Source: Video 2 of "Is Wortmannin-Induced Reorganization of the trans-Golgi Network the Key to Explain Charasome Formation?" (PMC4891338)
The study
The authors treat the giant internodal cells of Chara australis with wortmannin, an inhibitor of PI3 and PI4 kinases, and examine endocytosis, endosomal organelles and charasomes (convoluted plasma membrane domains) by light and electron microscopy.

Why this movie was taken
It tests uptake of a membrane dye under the drug; a separate movie shows a solvent (DMSO) control. The cell had 50 µM wortmannin for 2 h (caption; the methods text says 2.5 h pretreatment, a dye pulse, then 30 min in dye-free drug solution). Red is AM4-65, a styryl dye that marks the plasma membrane, including charasomes, and organelles involved in endocytosis. Single panel, confocal view of the cell cortex, optical section about 1.2 µm thick. Frames are 1 s apart, 48 frames, played at 5 per second; no clock is printed. Scale bar 2 µm. The white arrow was added by the authors to mark a starting position to watch.

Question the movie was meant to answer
Which dye-stained structures are present in the cortex of a wortmannin-treated cell, how large are they, and how do they behave over time?

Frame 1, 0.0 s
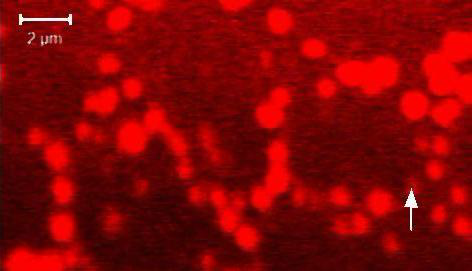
The giant internodal cell of Chara lines its wall with plasma membrane, folded in places into charasomes, and beneath it lies a thin cortical cytoplasm with the trans-Golgi network (TGN) and endosomes. Deeper in, myosin on actin bundles drives streaming. AM4-65 inserts into the outer leaflet of the plasma membrane and should reach internal organelles mainly by endocytosis, so dye inside reports uptake. PI3 and PI4 kinases make lipids that, in other plants, recruit the machinery for TGN traffic and endosome maturation; wortmannin blocks both, and there it often swells or fuses late endosomes. The experiment asks what this cell still internalizes, and whether the stained bodies move or change.

After about 2 h in the drug, the cortex holds many dye-rich bodies, most roughly 0.5 to 1.2 µm across, some lying singly and others in rows or clumps more than 2 µm long. The surrounding stain is weak, perhaps plasma membrane grazed by the section. Charasomes anchored at the surface and internal endosomal organelles could both look like this, and clumps may be touching neighbours rather than fused compartments, since their signal is saturated. Fainter bodies, including one just ahead of the arrow, are probably smaller or partly out of the section. Movement should help: charasomes should stay put, while organelles may travel.

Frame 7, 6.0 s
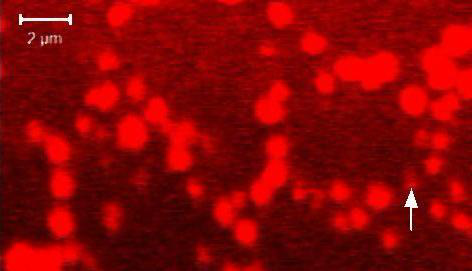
A small share of the dye-stained bodies are mobile organelles, while most of the cortex stays put, moving only in a common drift of about 0.2 µm. In the first two seconds one body leaves the clump beneath the slanting row near the middle. It covers roughly 1 µm in the first second, slows, and lodges at the row's lower end as a round body about 0.9 µm across. A fainter, elongated structure beside the row then edges toward it at a few tenths of a µm per second and touches it by 4 to 6 s.

Charasomes are anchored in the plasma membrane, so these two are more likely internal endosomal or TGN compartments. Their start-stop motion is far slower than bulk streaming in Chara, typically tens of µm per second, and probably reflects brief pulling or jostling in the cortical cytoplasm. Contact might precede fusion, but the saturated signal cannot show whether the membranes merge. The stationary bodies could be charasomes or stalled organelles, and the faint body at the arrow has not yet travelled.

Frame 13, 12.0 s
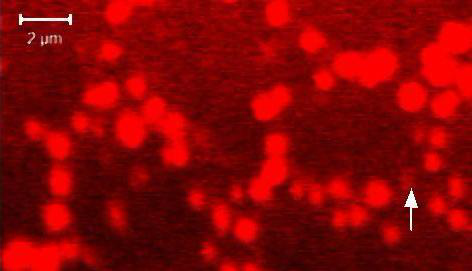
The stained organelles mostly shuffle in place, and one pair shows that contact need not mean fusion. Below the slanting row, the upper body of the pair shifts about 0.4 µm toward its round neighbour by 8 s. It touches it until about 9 s, then draws back, leaving a clear gap by 11 to 12 s, with both bodies still distinct. This behaviour favours separate endosomal or TGN compartments that jostle and part, and supports reading at least some clumps as neighbours in contact. Weak, reversible pulling by the cortical cytoskeleton or buffeting by nearby flow could cause it, but neither is visible.

At the foot of the upright stack in the middle of the field, a smeared faint structure beside two small bodies becomes a compact round body after a few tenths of a µm of movement, probably because it slowed or settled into focus. Large bodies and clumps keep their size and arrangement, with only the shared drift. The body at the arrow remains faint and makes no clear excursion.

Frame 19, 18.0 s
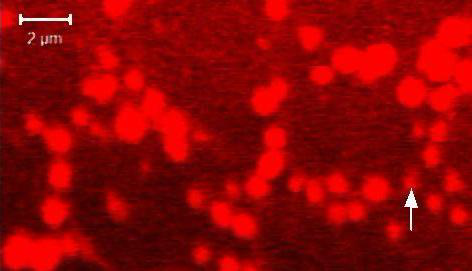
Small stained organelles make quick, reversible excursions, as if loosely held in the cortex rather than carried along a track. The small body below and to the left of the arrow's tip swings about 0.6 µm toward a neighbouring pair, touching it at 16 s, and is back near its starting place at 17 s, still separate. The faint body at the arrow brightens by 15 to 16 s. It is missing from the tip at 17 s, while a smear lies against the body below and to the right, and a body is at the tip again at 18 s. This is probably a hop of about 0.8 µm and back, though a focus change plus a second organelle could look the same.

The two bodies below the slanting row touch again, so their contact is repeated and reversible. Tethering to cortical actin with intermittent pulling, or buffeting by streaming, could explain this. Large bodies and clumps stay put, consistent with charasomes or stalled organelles.

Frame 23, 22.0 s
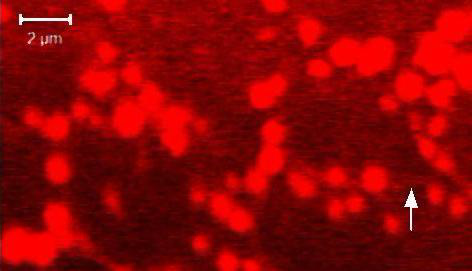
The organelle marked by the arrow breaks free and makes the first sustained, directional run seen so far. It is still at the tip at 19 s. By 20 s it has probably moved about 1 µm, lying faintly beside a small body, then covers another 1.4 µm or so, and by 22 s slows to a compact spot against a large round body. This run of nearly 3 µm in 3 s, while its neighbours share a drift of only about 0.2 µm, identifies it as a mobile endosomal or TGN compartment rather than a charasome. Some small bodies can therefore be transported despite the drug. At roughly 1 µm per second, short actomyosin-driven runs are plausible, as is capture by slow local flow.

To the left of the arrow, the two small bodies nearest the central stack, still separate at 19 s, come together by 20 s and share one larger oval outline through 22 s, a candidate coalescence. Near the arrow, a second organelle moves about 0.7 µm and touches a neighbour. On the opposite side, the lowest body of that side's upright row moves a few tenths of a µm against the drift and is in contact with the large clump by 20 s. Groups can thus gain members by contact, but saturated outlines leave fusion unproven.

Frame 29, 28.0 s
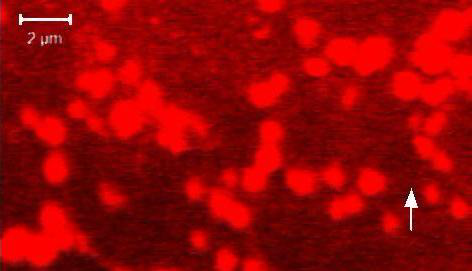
The organelle that ran from the arrow does not stay docked against the large round body. It leaves after a brief contact and travels on alone into open cytoplasm, ending about 1.5 µm away. Most of that distance, roughly 0.9 µm, falls between 23 and 24 s. It then slows to a few tenths of a µm per second, wavers by 27 to 28 s and looks elongated in changing directions. Its stop, restart and slowing fit an endosome or TGN compartment that engages actomyosin intermittently better than one carried by steady flow, though uneven local flow remains possible. The changing outline may be deformation, tumbling or motion during the scan.

Elsewhere, organelles gather without travelling far. Two small bodies to the left of the arrow close their gap by 25 s and remain joined at 28 s, and the large round body meets its neighbour by 27 to 28 s. These contacts outlast some earlier touches, but joined outlines could still be separate organelles below the resolution limit, so fusion is unproven. Most large bodies keep their positions and sizes.

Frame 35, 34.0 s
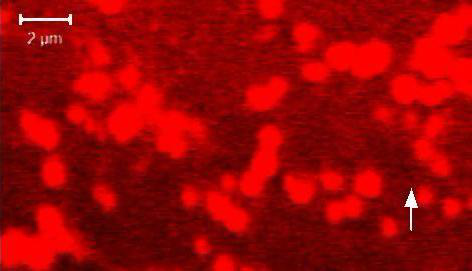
The mobile organelle turns around and heads back toward the small bodies beside the large round body it left earlier, so its transport is reversible as well as intermittent. It shifts about 0.2 µm in the first second, jumps about 0.8 µm by 30 s, nearly stalls until 32 s, then advances more slowly and stops short of the group, about 1.5 µm from its 28 s position. Steady local flow explains a reversal poorly. Intermittent actomyosin pulling on differently oriented filaments, or eddying flow, is plausible. Its signal stays at a similar level, so it probably remains within the section.

The joined pair to the left of the arrow shows a notch again by 34 s, suggesting two organelles in contact rather than a completed fusion. Two small bodies in the group ahead also bridge at 33 s and separate a second later. At the opposite side, a touching pair now shares one smooth, elongated outline, and the pair below the slanting row also remains joined, so fusion there is possible but unproven. The large clumps remain anchored or stalled.

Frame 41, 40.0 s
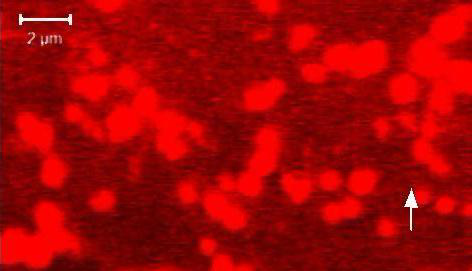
Long contact between stained organelles can also be temporary. The large round body parts from the neighbour it met at 27 to 28 s: the notch between them deepens at 35 s, narrows to a weak bridge at 36 to 37 s and is a clear gap by 38 s. The neighbour shifts about 0.4 µm, turns from lying across to lengthwise, and by 40 s bridges the large clump and the chain of small bodies below it. An organelle exchanging partners fits this better than fusion, since both bodies stay distinct and similar in size. It also shows that bodies among the clumps can move, so not all are anchored charasomes.

The organelle that ran from the arrow, still followed from second to second beside the small group, creeps about 0.5 µm sideways until 38 s, then stalls. At about 0.15 µm per second, this is far slower than its runs and suggests loose tethering between pulls. The joined pair to the left of the arrow stays notched, and most other large bodies hold their positions. Diffuse stain between the bodies is rising, most where the cortex was darkest, probably because the section shifts closer to the stained plasma membrane, so slight broadening of outlines is not swelling.

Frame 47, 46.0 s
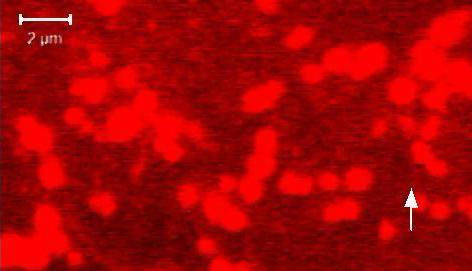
The organelles exchange contacts again, but none makes a long run. The lengthwise neighbour that bridged the large clump and the small bodies below it parts from the small bodies: a notch forms at 41 to 42 s, is clearest at 43 s and persists weakly to 46 s, while the neighbour stays against the clump. At the opposite side of the field, a bulge on the large clump shifts about 0.5 µm and from 42 to 43 s stands out as a small, nearly separate body, which may be a member leaving or a bud.

Other contacts persist. The pair below the slanting row and the two bodies that met beside the central stack at 20 s still share outlines, so tethering or slow fusion remains possible there. The organelle that ran from the arrow stays parked, moving by little more than the shared drift. After several micrometres of runs, this suggests lost motor engagement or tethering in the cortex. The joined pair to the left of the arrow rotates slightly without separating.

Outlines have broadened and faint bodies in the darker half have brightened together with the diffuse stain, most likely as they came into the section. This gives no evidence of swelling, so any enlargement by wortmannin probably came earlier.

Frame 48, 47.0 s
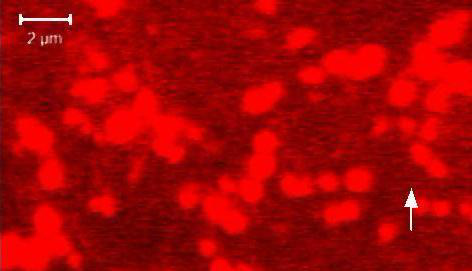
The cortex is essentially unchanged in this last second: the stained organelles shift by no more than about 0.2 µm, none makes a run, and the organelle that ran from the arrow remains parked beside the small group. A notch looks sharper between the upper bodies of the upright row on the opposite side, which fits separate organelles in contact, but one frame cannot establish a separation.

Over 47 s, the treated cell thus shows two behaviours: most large bodies and clumps stay anchored or stalled, while a minority of bodies jostle, exchange contacts and occasionally run at about 1 µm per second. Motility therefore persists in the drug, probably through intermittent actomyosin pulling. AM4-65 alone cannot tell charasomes from stationary endosomes or TGN, all the more because wortmannin is reported to turn Chara TGN into tubular networks resembling charasomes (PMC5266738). The authors' solvent control also holds mostly fixed bodies, but they look smaller and less clustered and only faint organelles move, so the drug may have enlarged or gathered stained compartments. One cell of each, imaged differently, cannot settle it.

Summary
The Chara internodal cell keeps a thin cortical cytoplasm against its plasma membrane. AM4-65 marks that membrane, including charasomes, and reaches internal organelles by endocytosis. After about 2 h in wortmannin, the cortex already holds many stained bodies at 0 s, some in rows or clumps. Most large bodies stay anchored or stalled: 13 of 16 followed end within about 0.2 µm of their starting place once the shared drift is removed. A minority, probably endosomes or trans-Golgi network (TGN), jostle. One pair touches at 8 to 9 s, parts by 11 to 12 s, then rejoins by 17 s and stays joined. The organelle at the arrow makes a probable hop at 17 to 18 s, runs nearly 3 µm between 19 and 22 s, pauses, moves on, reverses between 28 and 34 s and is parked from 38 s. Bodies join others (about 20 s) and leave contacts (35 to 38 s and 41 to 43 s). Intermittent actomyosin pulling probably explains the runs, but actin is not labelled. Diffuse stain rises, mostly in the darker half and after 22 s, probably as the section shifts toward the plasma membrane, so broader late outlines are not evidence of swelling.

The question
The movie answers this partly. Stained bodies are mostly 0.5 to 1.2 µm across, with clumps over 2 µm long; saturation and blur make these probable overestimates. Most bodies hold their arrangement from 0 to 47 s, while a few make brief contacts (8 to 12 s) or start-stop, reversible runs (19 to 34 s). The runners are probably internal, so dye uptake has not stopped completely, in line with reports that 50 µM wortmannin does not inhibit endocytosis in Chara (PMC8211606). The solvent control, one frame per 3.7 s, also shows mostly fixed bodies, with only faint organelles moving between them. Its bodies are smaller (median about 0.5 µm, against about 0.8 to 1 µm here) and its largest connected group is about 1.2 µm in equivalent diameter, against about 2 to 3 µm. This suggests enlarged or clustered stained compartments and larger mobile ones under the drug, but brightness and sampling differ and each movie shows one cell. Fixed bodies alone are not a drug effect. Their identity stays open, because wortmannin is reported to turn Chara TGN into networks resembling charasomes (PMC5266738).

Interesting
First, contacts can dissolve even after about 8 to 9 s (27 to 36 s), yet others last: the pair below the slanting row from 17 s, and two bodies beside the central stack from 20 s. This could mean tethering in some and slow fusion in others. I am fairly sure of the separations but unsure of the mechanism. Unsaturated super-resolution imaging, photoactivated-content mixing or serial-section electron microscopy could test it.

Second, the arrow's organelle runs at about 1 µm per second, stops and reverses, much slower than typical Chara bulk streaming. It may switch between motor engagement and tethering. The motion is clear apart from brief ambiguity at the initial hop; its cause is uncertain. Labelled actin, cytochalasin or myosin inhibition, and inert beads reporting local flow could separate transport from drift.

Third, rows of bodies largely persist for 47 s, although members shift or join clumps. A cortical scaffold might hold them, or the rows might follow charasome-rich membrane. Confidence is low. Co-imaging actin, microtubules and charasome and TGN markers, with random-position statistics, would test this.

